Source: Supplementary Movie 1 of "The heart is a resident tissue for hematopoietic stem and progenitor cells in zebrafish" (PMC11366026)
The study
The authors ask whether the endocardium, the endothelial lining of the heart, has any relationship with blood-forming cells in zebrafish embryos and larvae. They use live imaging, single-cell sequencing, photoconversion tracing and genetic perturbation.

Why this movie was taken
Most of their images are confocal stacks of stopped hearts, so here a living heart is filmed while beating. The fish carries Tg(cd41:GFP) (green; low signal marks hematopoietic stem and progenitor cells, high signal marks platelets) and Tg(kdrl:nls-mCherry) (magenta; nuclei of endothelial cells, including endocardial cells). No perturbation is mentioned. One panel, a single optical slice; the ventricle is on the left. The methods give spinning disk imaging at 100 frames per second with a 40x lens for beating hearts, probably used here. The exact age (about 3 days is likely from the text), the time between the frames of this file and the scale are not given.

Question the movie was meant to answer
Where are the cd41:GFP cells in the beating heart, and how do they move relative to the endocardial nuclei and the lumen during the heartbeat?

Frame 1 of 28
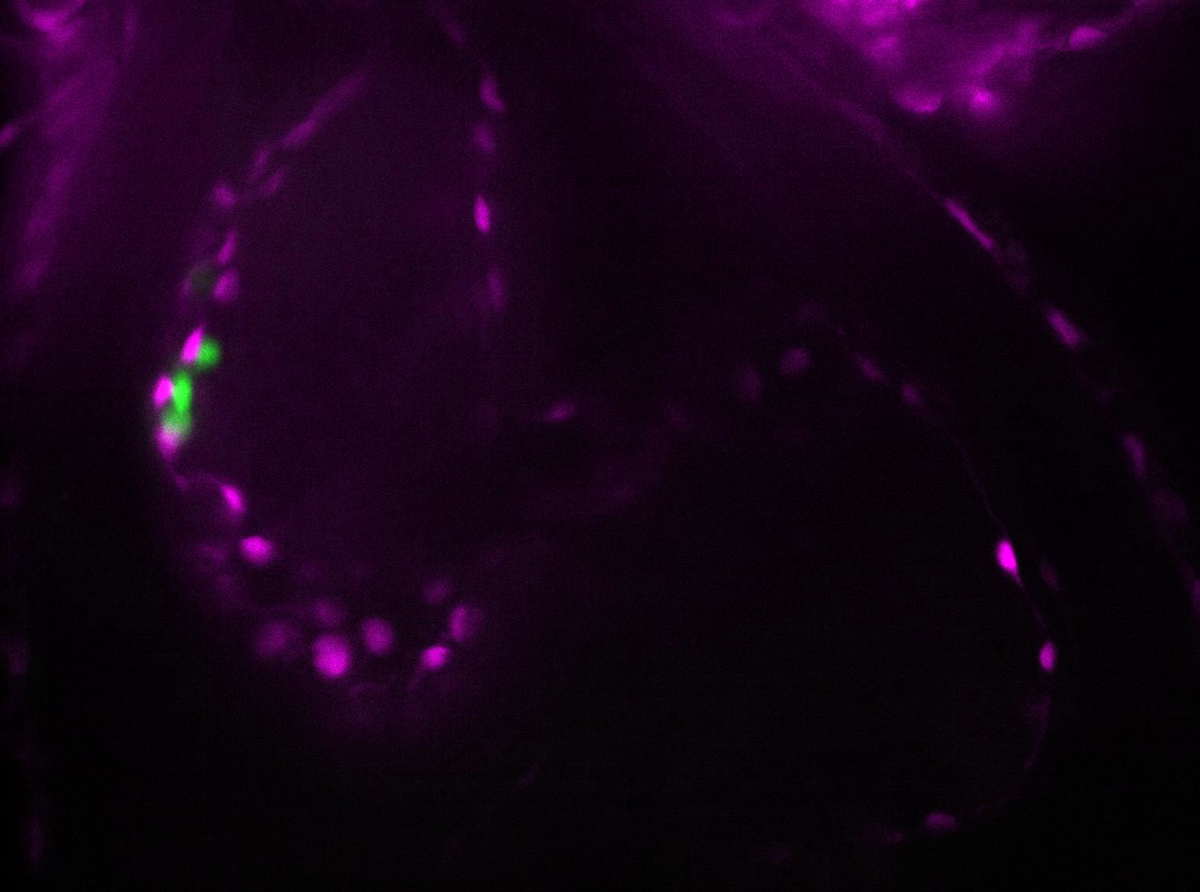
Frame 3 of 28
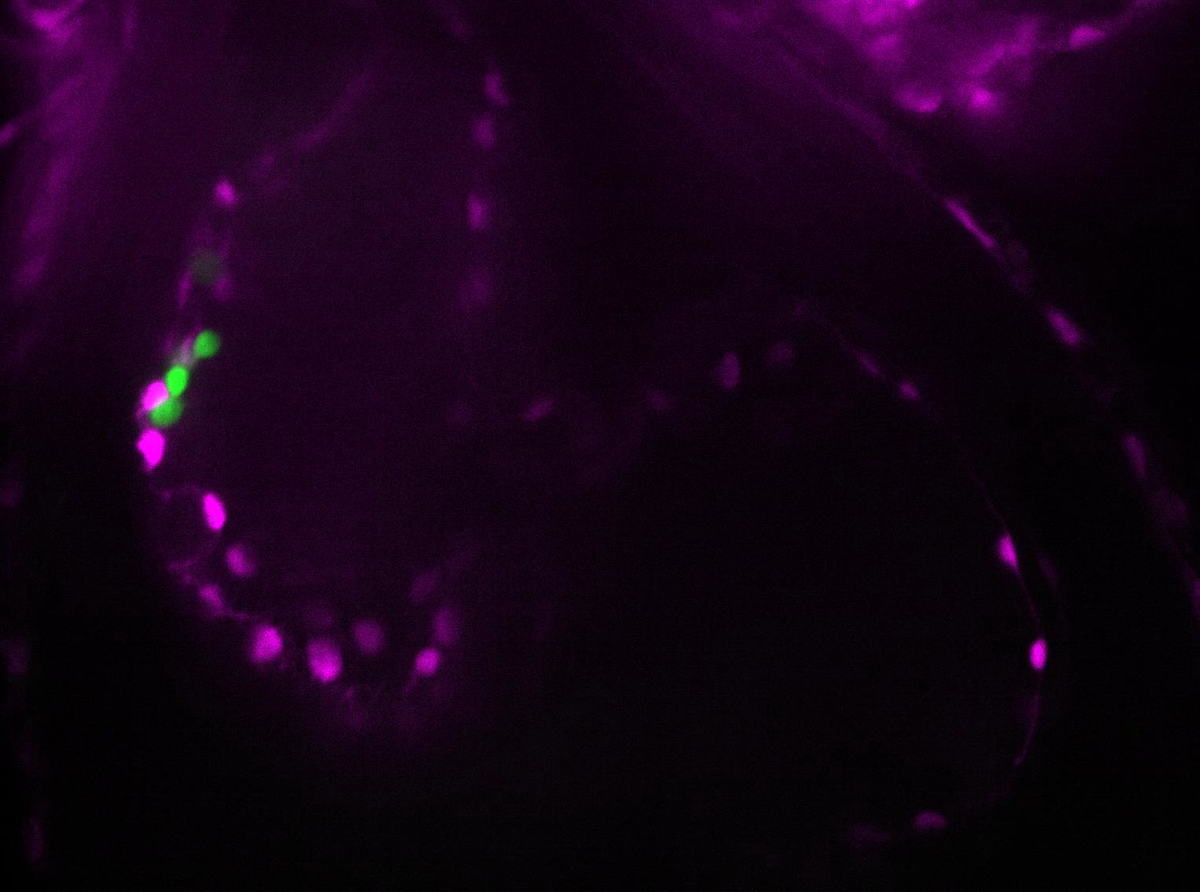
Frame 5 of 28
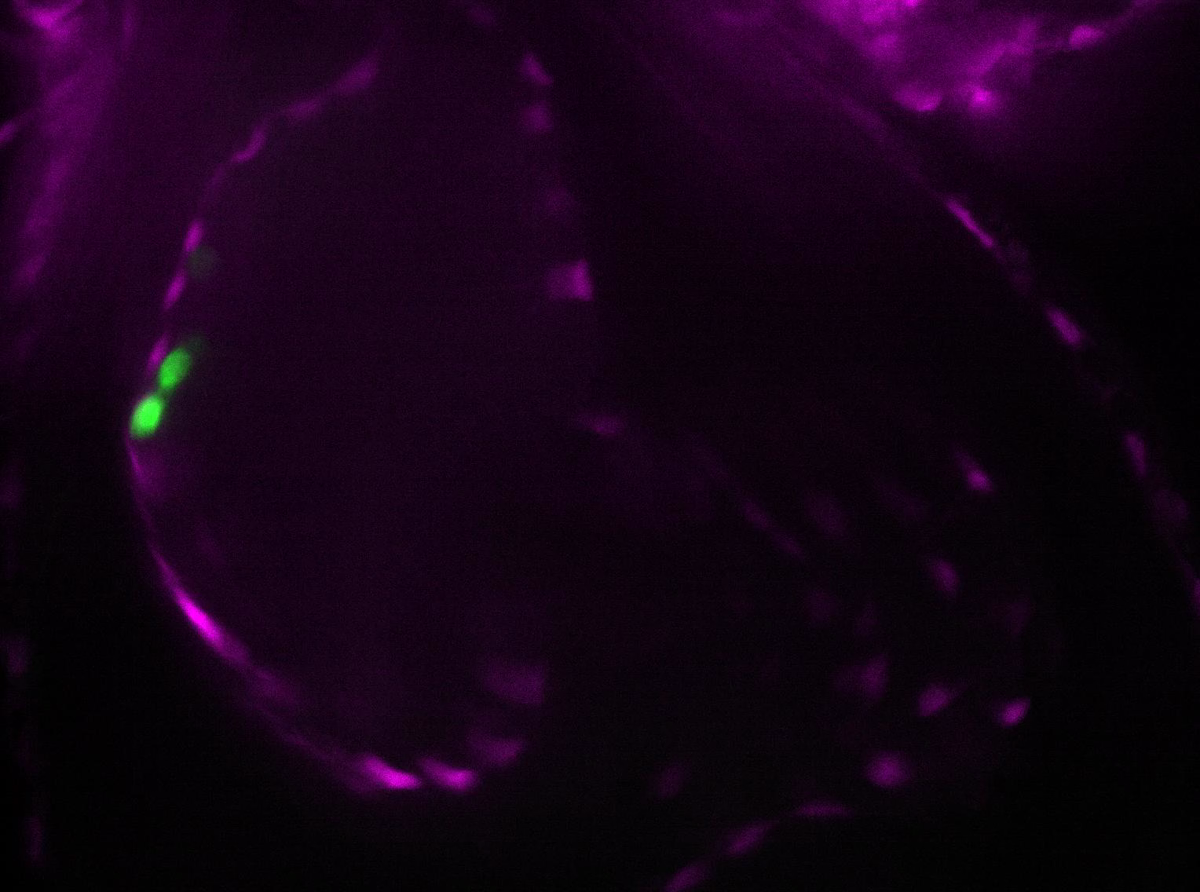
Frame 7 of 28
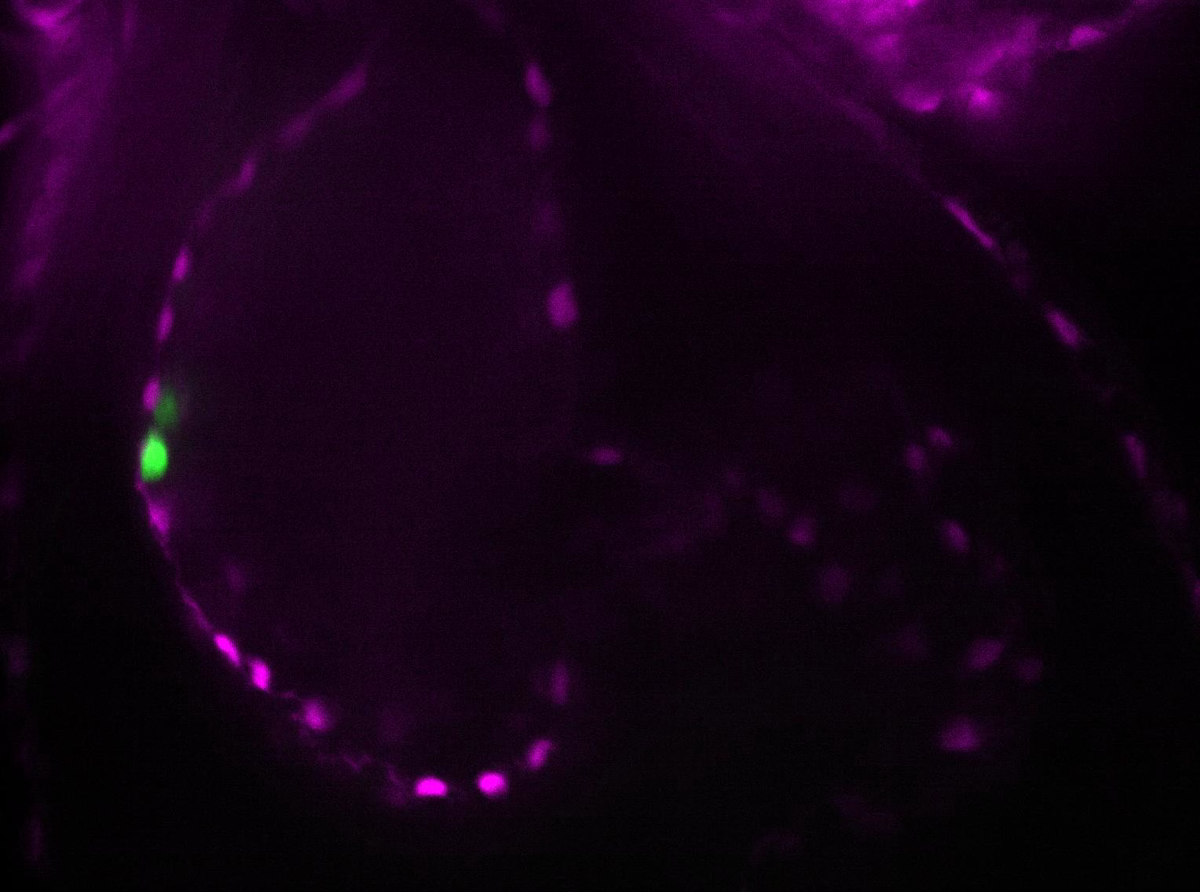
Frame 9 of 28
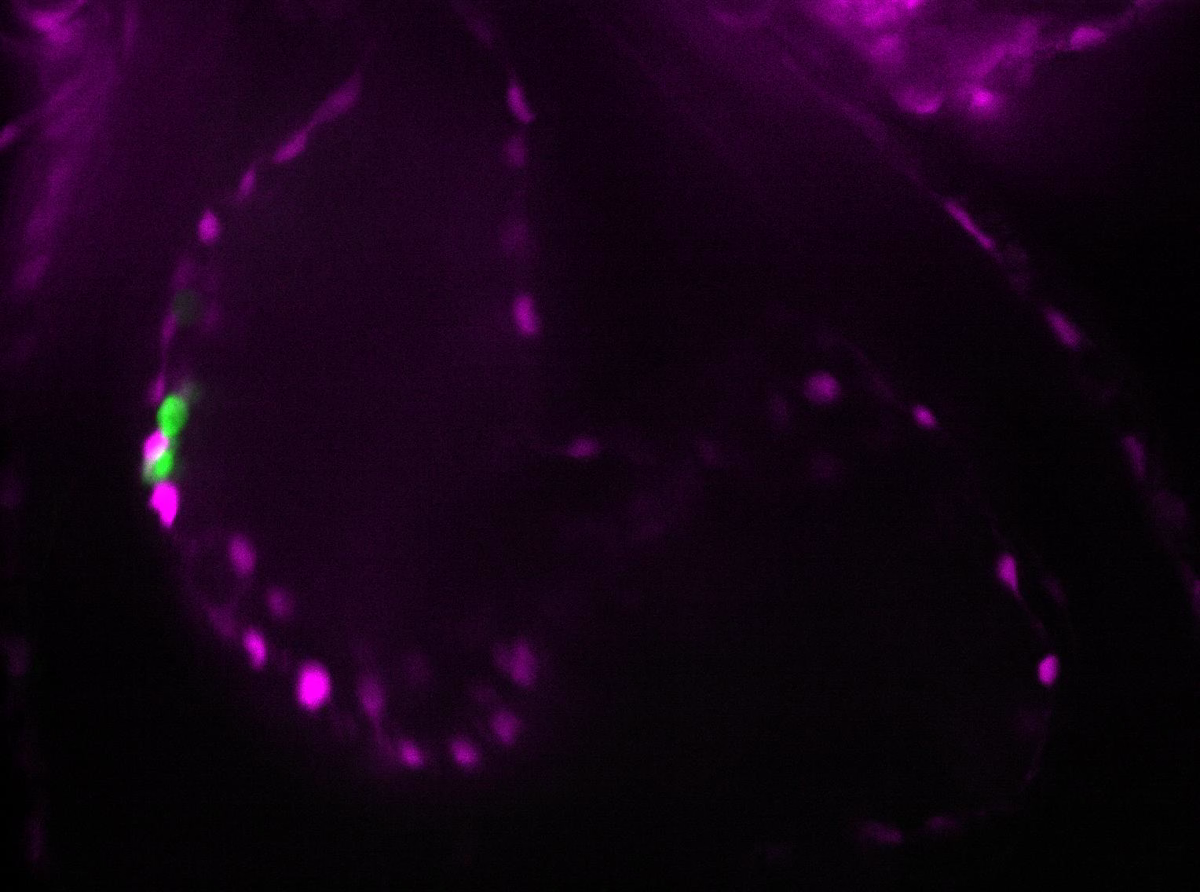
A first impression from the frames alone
A chain of cd41:GFP cells stays anchored to the ventricular endocardium through more than two beats. Frames: the bright cells keep their order and place along the lining. They move outward in filling (3-5, 15-17), baseward in systole (9-13, 20-24), and reverse with the wall (13-15, 24-26). Cells that disappear at full volume return in the same order. Inference: they adhere to the lining or sit within it, because free cells should be carried off by ejection. The chain arrangement could mean local division, successive capture at one site, or emergence from the wall; the movie cannot tell these apart. The beating heart matters because stopped-heart stacks cannot exclude cells that merely settled there.

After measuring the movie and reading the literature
Blood precursor cells stay put on beating heart
In one zebrafish heart a short row of blood precursor cells keeps its order and place on the inner wall through about two and a half beats, as the paper itself reports, but the two colours of this movie beat at different rates and so were probably not filmed at the same moment.

What could not be tested comes first. Movie 1 is one heart and about 2.5 beats, without a membrane marker, a visible circulating green cell, or a second beating-heart movie of cd41 cells. It cannot show the cause of retention or the origin of the cells.

What it does show is a row of three clear cd41:GFP bodies, with a fourth as a shoulder, on the outer ventricular wall in 28 of 28 frames and in the same order by eye whenever they can be resolved. The upper cells fade when the ventricle is full and return, as expected if the wall carries them out of the optical slice. Re-timed to its own beat, the row returns within 1.6 px rms after one beat (16 frame pairs) and 2.9 px after two (5 pairs), roughly a tenth of a cell width. This is larger than the 0.53 px of the nuclei, and automatic peak counts vary from 2 to 5, so small slips are not excluded.

The claim that the cells move with the wall needs care. The best one-beat lag is 11.1-11.4 frames in 13 of 13 green frames and 11.7-11.9 in 13 of 13 frames of the wall nuclei. The method recovers an imposed period. One heart cannot beat at two rates, so the colours were probably taken at different times and overlaid, although the caption says the heartbeat is captured in real time. Assuming one shared 12-frame beat makes the row appear to jump by up to 16 px, with a direction that depends on beat phase; that fits mistiming better than sliding. Overlap of a green cell and a nucleus in one frame should not be read as contact or identity. Folded on their own beats, the two colours follow similar paths, which is consistent with attachment without measuring it.

Movie 2 gives a partial control with another marker. At its sharpest phase two wall bodies are found again within 5 px in 14 of 15 and 15 of 15 beats, against 1 of 15 for one lumen body; at other phases only 4-11 of 16 pass, usually missing by 5-8 px.

The source paper already states stable attachment from these two movies, maps the preferred site, shows fewer attached cells without itga4 or vcam1b, and addresses origin. Verdict: retention in this heart is real and already published. What remains is a technical warning about the overlay of Movie 1, which should not be used for fine cell-to-nucleus measurements.

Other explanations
(1) Cells held in a slow-flow pocket without adhesion: about 0.06. Movie 1 has no flow marker. Against: flow past wall cells in Movie 2 and the itga4/vcam1b data.
(2) Slow sliding or rolling: about 0.04 for anything above about 3 px over two beats; smaller slips are not excluded. Against: the 12-frame residual changes sign with beat phase and falls to 1.6 px when re-timed.
(3) One or more cells within or behind the lining, or endocardial cells switching on cd41: about 0.2, compatible with retention. The mistimed colours make overlap in Movie 1 uninterpretable.
(4) Repeated frames imitate stability: rejected, same-phase frames differ.
(5) The colour mismatch is a real mechanical lag: rejected, since a fixed lag cannot give two periods.

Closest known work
Nearest: PMC11366026, the source paper (opened): same movie, same finding, plus origin and adhesion experiments. Left over: beat-by-beat numbers for this row and the channel mismatch, which is a technical point, not new biology.
PMC5400512 (opened, passages): hemogenic endocardium in chick and mouse; origin, not retention in a beating zebrafish heart.
PMC4263077 (opened, passages): combining images of different heartbeats requires matching their phase; the same principle, not this case.
PMC12014711 and PMC7290801 (not opened, search openings only): review of endocardial hematopoiesis; circulating progenitors recruited by mouse endocardium.

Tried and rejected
A shared 12-frame beat: fits green poorly. Drift along the wall: removed by re-timing green with its own period. Frame duplication: not found. Automatic counting of the row: unstable, 2-5 peaks per frame, and of Movie 2 wall bodies, 1-5 per frame, so counts were not used as cell numbers. Red-minus-blue against green gave no sign of bleed-through but is a weak test, because red and blue form one magenta display channel. The neighbouring-nucleus track joins detected peaks whose identity was assigned by eye; exact cell-to-nucleus distances were not reported because the phase offset between colours is not known independently.

